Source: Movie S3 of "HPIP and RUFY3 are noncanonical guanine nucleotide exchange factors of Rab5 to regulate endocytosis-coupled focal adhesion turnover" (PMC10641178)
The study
The authors use the human breast cancer line MDA-MB231 to study three proteins, HPIP, RUFY3 and the early endosomal GTPase Rab5, in cell migration. They knock the proteins down with siRNA, singly or all three together (siHERURA), and compare with control siRNA.

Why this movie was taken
It is one of five movies (S1-S5) of focal adhesions in living cells on fibronectin-coated plates, filmed from 48 h after co-transfection with siRNA and a red Paxillin fusion (DsRed-Paxillin in the methods and figure legend, mCherry-Paxillin in the text). Red reports Paxillin, a focal adhesion marker. The five movies probably match the five siRNA conditions, but the caption does not say which this is; from figure order it may be siRUFY3, or siRab5. Single panel, fluorescence microscopy. The printed clock runs from 00:00:00 to 01:21:00, read as hours:minutes:seconds; the methods state about 1 h of monitoring. No scale bar is visible.

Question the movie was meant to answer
How do individual Paxillin-labelled focal adhesions behave over time in this cell?

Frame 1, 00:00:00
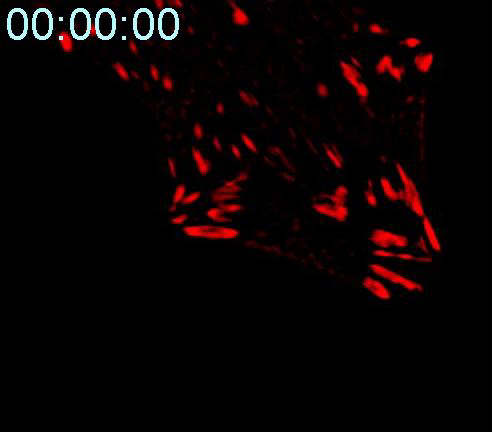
This MDA-MB231 breast cancer cell, of which only part is in view, grips fibronectin through focal adhesions, where integrins crossing the membrane bind the matrix outside and, through adaptors such as paxillin and talin, connect to contractile actin bundles inside. In migrating cells generally, small adhesions form behind the advancing edge, then either turn over quickly or lengthen as myosin drives actin past them, and must later disassemble to let the cell move. Rab5 is known to act in integrin trafficking, and its arrival at adhesions is followed by their disassembly (PMC5045416), so losing it, or partners such as HPIP or RUFY3, could slow turnover. Which siRNA this cell received is not stated.

At the start the cell is well spread and firmly anchored. Its largest, paxillin-rich plaques crowd into three corners, two lower and one upper, many elongated and pointing toward the corner, as expected of mature adhesions pulled by stress fibres. The free edges between corners carry only faint paxillin and bow inward, one of them strongly, probably because tensed actin cables span between the anchor points. Smaller oval plaques and dim streaks lie further inside; the dim ones could be assembling, dissolving or simply thin, and one frame cannot tell. The test is which plaques persist, slide, grow or vanish, and whether new ones appear at the edges.

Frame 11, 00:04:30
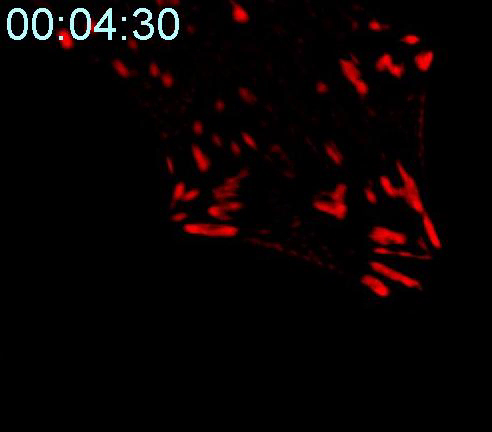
The cell holds its grip: over four and a half minutes every large paxillin plaque at the corners and further inside persists with nearly the same outline, and no new adhesion appears along the edges. Individual plaques do not slide relative to their neighbours; the whole set shifts together by a small amount, which is drift rather than adhesion movement. Paxillin itself exchanges within seconds to minutes in other cells, so a steady plaque probably means that binding and loss are balanced, not that its molecules are frozen.

The faint interior streaks are weaker by 04:30, and the thin twin streaks above the forked inner plaque blur into one. This could be early disassembly of weak adhesions, but small plaques across the cell soften at the same moment, so a slight focus change explains it equally well. Since nascent adhesions often turn over within minutes, the lack of new ones suggests these edges are not actively protruding now. The interval is too short to judge slowed turnover.

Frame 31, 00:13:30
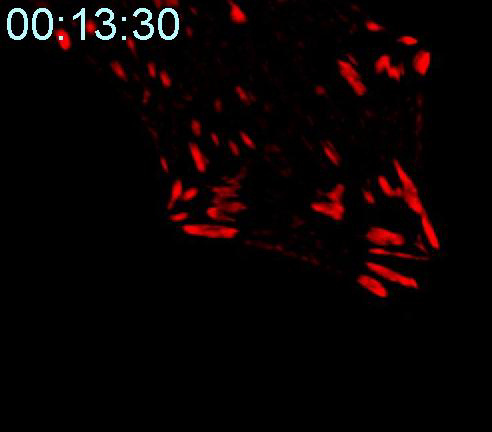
The cell pushes out, or lets relax, the inward-curving free edge between the upper plaques and the lower corner with the long bar-like plaque. From about 00:06 the dim paxillin line along this edge moves steadily outward, and by 13:30 it lies roughly a quarter of the bar's length beyond its former place. Just inside, a faint paxillin spot becomes a small distinct streak by about 10:30 and is still present at 13:30. This fits local protrusion, with integrins binding fresh fibronectin and recruiting paxillin behind the edge, although a drop in the pull of an edge actin cable could also flatten the curve.

The large plaques at the corners persist without sliding or dissolving, probably still held by stress fibres. Most small plaques sharpen again after 04:30, so their earlier softening was focus. A few weak adhesions do fade: the dimmest inner streaks lose about half their paxillin, and so does a small isolated spot near the upper-corner plaques. Within the stacked streaks near the lower corner, paxillin thins at the inner tip and broadens lower down, possibly slow remodelling. Nine minutes of stability fits mature adhesions generally, so it cannot by itself show a knockdown effect.

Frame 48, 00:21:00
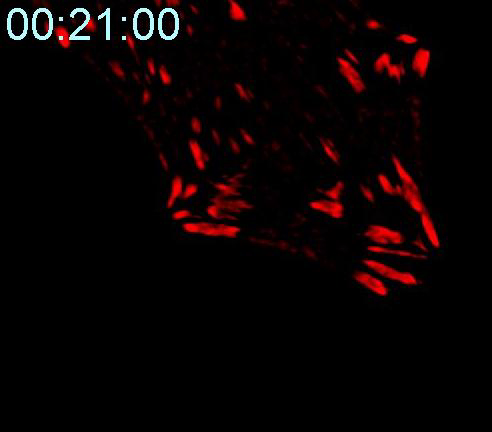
The cell keeps advancing its inward-curving edge and turns over the small adhesions behind it while its large anchors hold. The dim paxillin line there moves further out, though more slowly, and the curve flattens. The streak that assembled earlier becomes more compact and paxillin-rich, and faint new spots appear beside it, while the older plaque nearer the edge loses close to half its starting paxillin. Replacing adhesions as the edge passes beyond them is typical of advancing lamellae in other cells. Deeper in, the small isolated spot near the upper-corner plaques falls to under a third of its starting signal. Since its neighbours stay bright, this is probably true disassembly rather than focus loss.

A thin streak flanking the long upper-corner plaque strengthens. The two outermost lower-corner plaques extend slightly at their inner ends, and so does the large plaque at the upper corner, perhaps by recruiting paxillin along stress fibres. The faintly labelled edge between the two lower corners draws inward a little, consistent with contraction between fixed anchors. Turnover is therefore not blocked, but without a control its rate cannot be called slow or normal.

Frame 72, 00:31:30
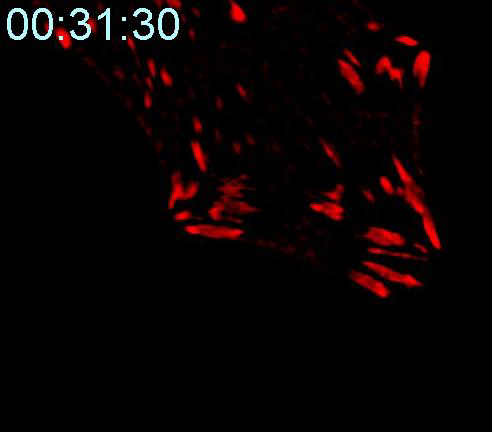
The cell is dismantling many of its small inner adhesions while reinforcing its corner anchors. Several small plaques between the corners lose paxillin gradually, the fading plaque near the curved free edge is now only a dim patch, and the forked inner plaque's twin-streaked neighbour thins to a single streak. Bleaching could exaggerate this, especially as the largest plaques may be too bright to show modest loss, but small plaques beside the fading ones keep their paxillin, so selective disassembly is likely.

The outermost plaques at the lower corner opposite the bar-like plaque lengthen further, the very outermost by more than a third since the start, and the large upper-corner plaque grows a tail pointing inward. Probably talin and vinculin, engaged by actin moving along the bundle, recruit more paxillin there. Beside the bar-like plaque, two neighbouring plaques join at their bases.

The curved edge above them moves out only slightly more and holds the ground it has gained, so this is a lasting local advance. The short streak beside the bar's corner disappears as the edge passes it, and only dots and thin dashes of paxillin mark the new line. The advance has so far left few strong adhesions at its front.

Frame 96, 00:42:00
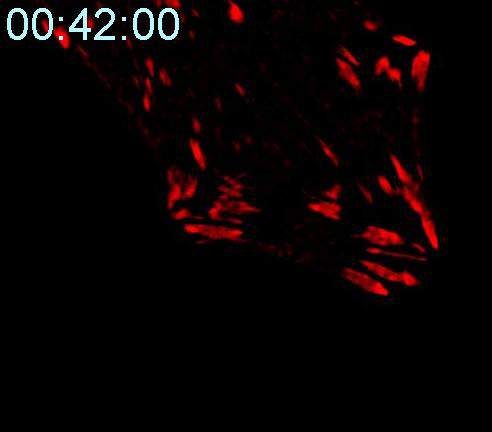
The cell keeps both lower corners anchored but redistributes paxillin within their adhesions. At the bar-like corner, the two plaques that had joined at their bases broaden gradually into a frayed patch of several prongs, reaching up along the newly advanced edge. The streaked stack beside them thins into separate, crossing strands, and a faint streak appears beneath the bar. Paxillin probably now follows individual actin bundles pulling in different directions, although partial disassembly could also leave such strands.

At the opposite corner, the outermost plaque keeps lengthening inward while its outer tip holds, so it grows rather than slides. Its neighbour gathers paxillin at its outer end and thins just behind, perhaps renewing the adhesion at its outer end or beginning to split. A thin streak also appears on the nearby side edge at about 40:30, so assembly continues there.

The curved edge has almost stopped advancing by about 00:37. The edge between the two lower corners, drawn inward earlier, has returned to its starting line or slightly beyond. Several small inner plaques fade further, but most large anchors remain after 42 minutes. Remodelling at held corners, with edges shifting between them, fits a cell under tension that is adjusting its outline rather than migrating; it does not identify the knockdown.

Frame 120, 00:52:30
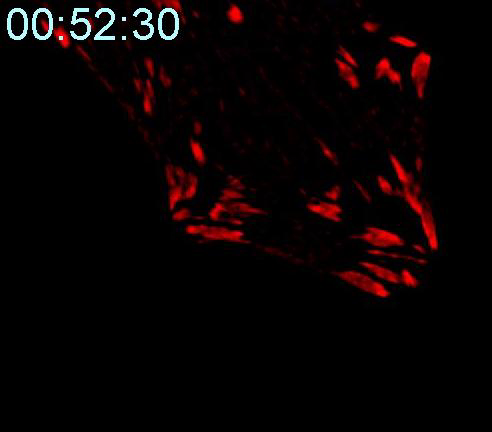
The cell is splitting one of its mature anchors while still building its neighbour. At the corner opposite the bar-like plaque, the plaque that had thinned behind its outer end now separates into a compact outer piece and a longer inner one. The gap deepens gradually, with neither piece sliding away, which favours local paxillin loss at the waist, the splitting alternative I raised earlier. Uneven pull from separate actin bundles could cause this. The thin streak above it also becomes patchy, while the outermost plaque extends a tapering inner tail, so loss and growth occur side by side under probably sustained tension.

On the nearby side edge, the new streak condenses into a small distinct plaque, so this assembly has lasted about ten minutes. Several small inner adhesions fade further, including one midway between the corners that is now barely detectable. The major anchors still hold: the cell is remodelling its adhesions piecemeal rather than releasing a corner.

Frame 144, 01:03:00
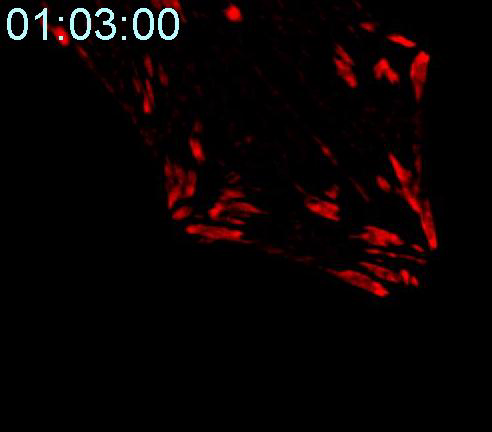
The cell carries on rearranging its mature adhesions without letting go of the matrix. At the corner opposite the bar-like plaque, the gap behind the compact outer piece deepens, and that piece changes too: its tip dims by about 00:55, then a second small spot gathers paxillin there from about 00:58, until two short prongs stand one beyond the other at 01:03. They are spaced along the plaque's own axis, so this division, like the earlier waist, cuts across the adhesion. Parallel actin bundles would divide it lengthwise, so local paxillin loss followed by renewed recruitment at the tip is the likelier cause. The broad plaque further inside develops a more ragged outline, where separate bundles could still be at work.

Growth continues beside this loss. The outermost plaque stretches its inner tail further along the edge while its outer end holds, and the young plaque on the side edge lengthens into a thin streak, suggesting that it is aligning with tension there. The uppermost strands near the bar-like plaque fade. After an hour both lower corners remain anchored, so remodelling is active, but whole-anchor disassembly is still not seen.

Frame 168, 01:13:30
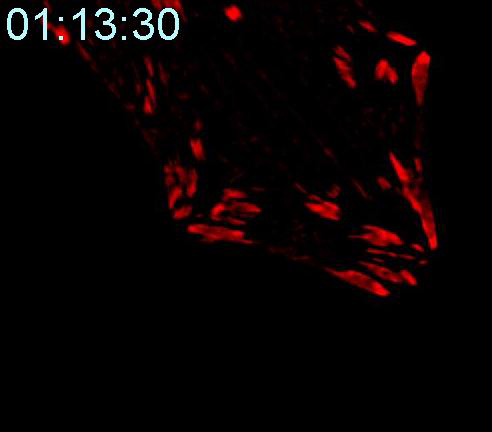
The cell is still rearranging paxillin within its anchors, and one split has reversed. At the corner opposite the bar-like plaque, the two small prongs come back together by about 01:07 to 01:10 and now form one elongated plaque. The notch was probably a temporary dip in paxillin, with the integrins beneath perhaps never fully cleared. On the side edge just above, paxillin fills the gap between two long neighbouring plaques, while the young streak beside them shortens to a compact remnant, so its growth has not lasted.

Loss continues elsewhere. The frayed patch near the bar-like plaque breaks gradually into separate clumps, and two small inner adhesions toward the opposite corner dim further while the large plaques near them hold, as would be expected if weakly loaded adhesions dissolve first, though load is not measured here.

Fusion, fragmentation and fading proceed together, but both lower corners keep their grip.

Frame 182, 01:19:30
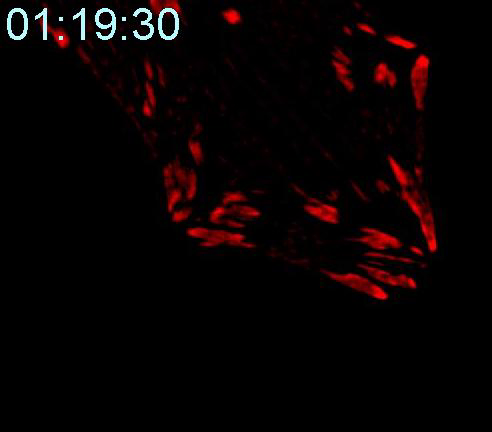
The cell rejoins an anchor that had seemed to divide, while some of its weaker adhesions keep dissolving. At the corner opposite the bar-like plaque, paxillin bridges the gap between the compact outer piece and its longer inner partner by 01:15:00, and the two remain joined. The waist split I described at 00:52:30 was therefore not permanent. Integrins probably persisted in the gap and recruited paxillin again, though fresh adhesion assembly there could look the same.

Loss continues close by: a tiny spot near this corner's tip loses about half its signal, and the young side-edge remnant loses the paxillin at its far end. Because the plaques beside them stay paxillin-rich, local disassembly is more likely than bleaching. Near the upper corner, the long plaque, already much weaker than at the start, begins to break into separate slanting strands, while a faint spot close to it gains paxillin from about 01:16:30, perhaps a small adhesion assembling.

After nearly 80 minutes, both lower corners still hold. The cell exchanges and rearranges paxillin within lasting anchors; without a control, that persistence cannot be assigned to any knockdown.

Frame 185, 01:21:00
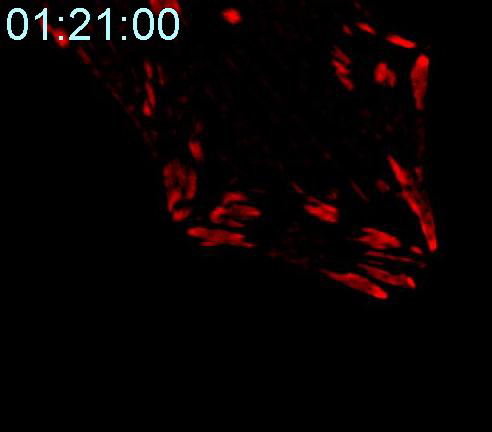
The cell does not visibly change its main adhesions over these last 90 seconds. The paxillin-rich plaques at both lower corners and near the upper corner keep their positions and outlines, and the anchor that rejoined is still continuous. The faint paxillin spots inside the cell and the thin line along the curved free edge vary slightly, but by too little to call assembly or loss. Paxillin remodelling here therefore takes several minutes or more to become visible, although single molecules probably exchange faster.

Over the whole 81 minutes, the curved edge advances by about a third of the bar-like plaque's length, nearly all in the first 35 minutes, and stays there. Most small inner adhesions fade, while the large corner plaques lengthen, fray, divide or rejoin without releasing the matrix. Actin flow and tension driven by myosin at fixed corners probably favour this, and inefficient integrin endocytosis could contribute. Persistent anchors would fit slowed disassembly after knockdown, but equally a well-spread control cell that reshapes an edge without migrating. Only measured lifetimes compared with the other conditions could separate these.

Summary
This MDA-MB231 cell holds fibronectin through integrin adhesions that recruit paxillin and, as known from other cells, link to contractile actin. Over 81 minutes it keeps its main corner anchors and remodels paxillin within and around them. Its inward-curving free edge advances by about a third of the bar-like plaque's length, mostly between 00:06 and 00:25, stops by about 00:37 and stays there. A few small adhesions assemble, mainly behind this edge (about 00:10–00:21) and on a side edge (from about 00:40), but some do not last. Many small inner plaques fade from about 00:10 onward, while most large plaques near them remain. From about 00:10, the outermost lower-corner plaque and the large upper-corner plaque lengthen steadily inward from nearly fixed outer ends, to about 2 and 2.7 times their starting lengths. Two plaques near the bar-like anchor join by 00:31 and become a frayed, clumped patch. Another anchor separates at a waist by 00:52 and rejoins by 01:15. Actomyosin probably stabilises loaded adhesions while weakly loaded ones dissolve, but actin and force were not imaged. No corner releases, and the cell reshapes an edge without evident migration of the part in view.

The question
Individual adhesions behave differently according to size and place. Of the plaques present at the start, 13 of 14 larger ones but only 3 of 20 smaller ones keep more than 30% of their paxillin signal at the same site after about 67 minutes. Large peripheral plaques lengthen, fray, split or rejoin with little sliding; small inner ones fade over tens of minutes, and few new ones appear. Frames 00:00, 00:42 and 01:21 show persistence, growth, edge advance and inner loss; 00:52:30, 01:13:30 and 01:15 show separation and rejoining. The movie answers the descriptive question fairly clearly for this part of one cell. It answers only partly for turnover: many adhesions outlast the recording, and bleaching, focus and saturation blur rates. It cannot identify the knockdown or show an effect without control lifetimes.

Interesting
1. The two most strongly lengthening plaques extend along concave cell edges, away from their corners (00:00 versus 01:21). Edge actin cables may guide their growth. The growth is clear; the cause is a guess, and in U2OS cells adhesion growth depends on myosin-driven actin flow more than on the amount of tension (PMC3726642). Imaging actin flow with paxillin, adding traction-force microscopy and cutting the cable by laser would test it.

2. The curved edge flattens by advancing early and then stops, while the anchors at its ends hold. The advance is clear; whether the cell protrudes there or an edge cable loosens is open. Imaging membrane, actin and myosin together at this edge would tell.

3. Paxillin separation can reverse: a gap visible by 00:52 closes by 01:15. Integrins may remain in the gap and recruit paxillin again. I am fairly sure of the rejoining, but not of the mechanism. Two-colour integrin and paxillin TIRF would show whether receptors leave.

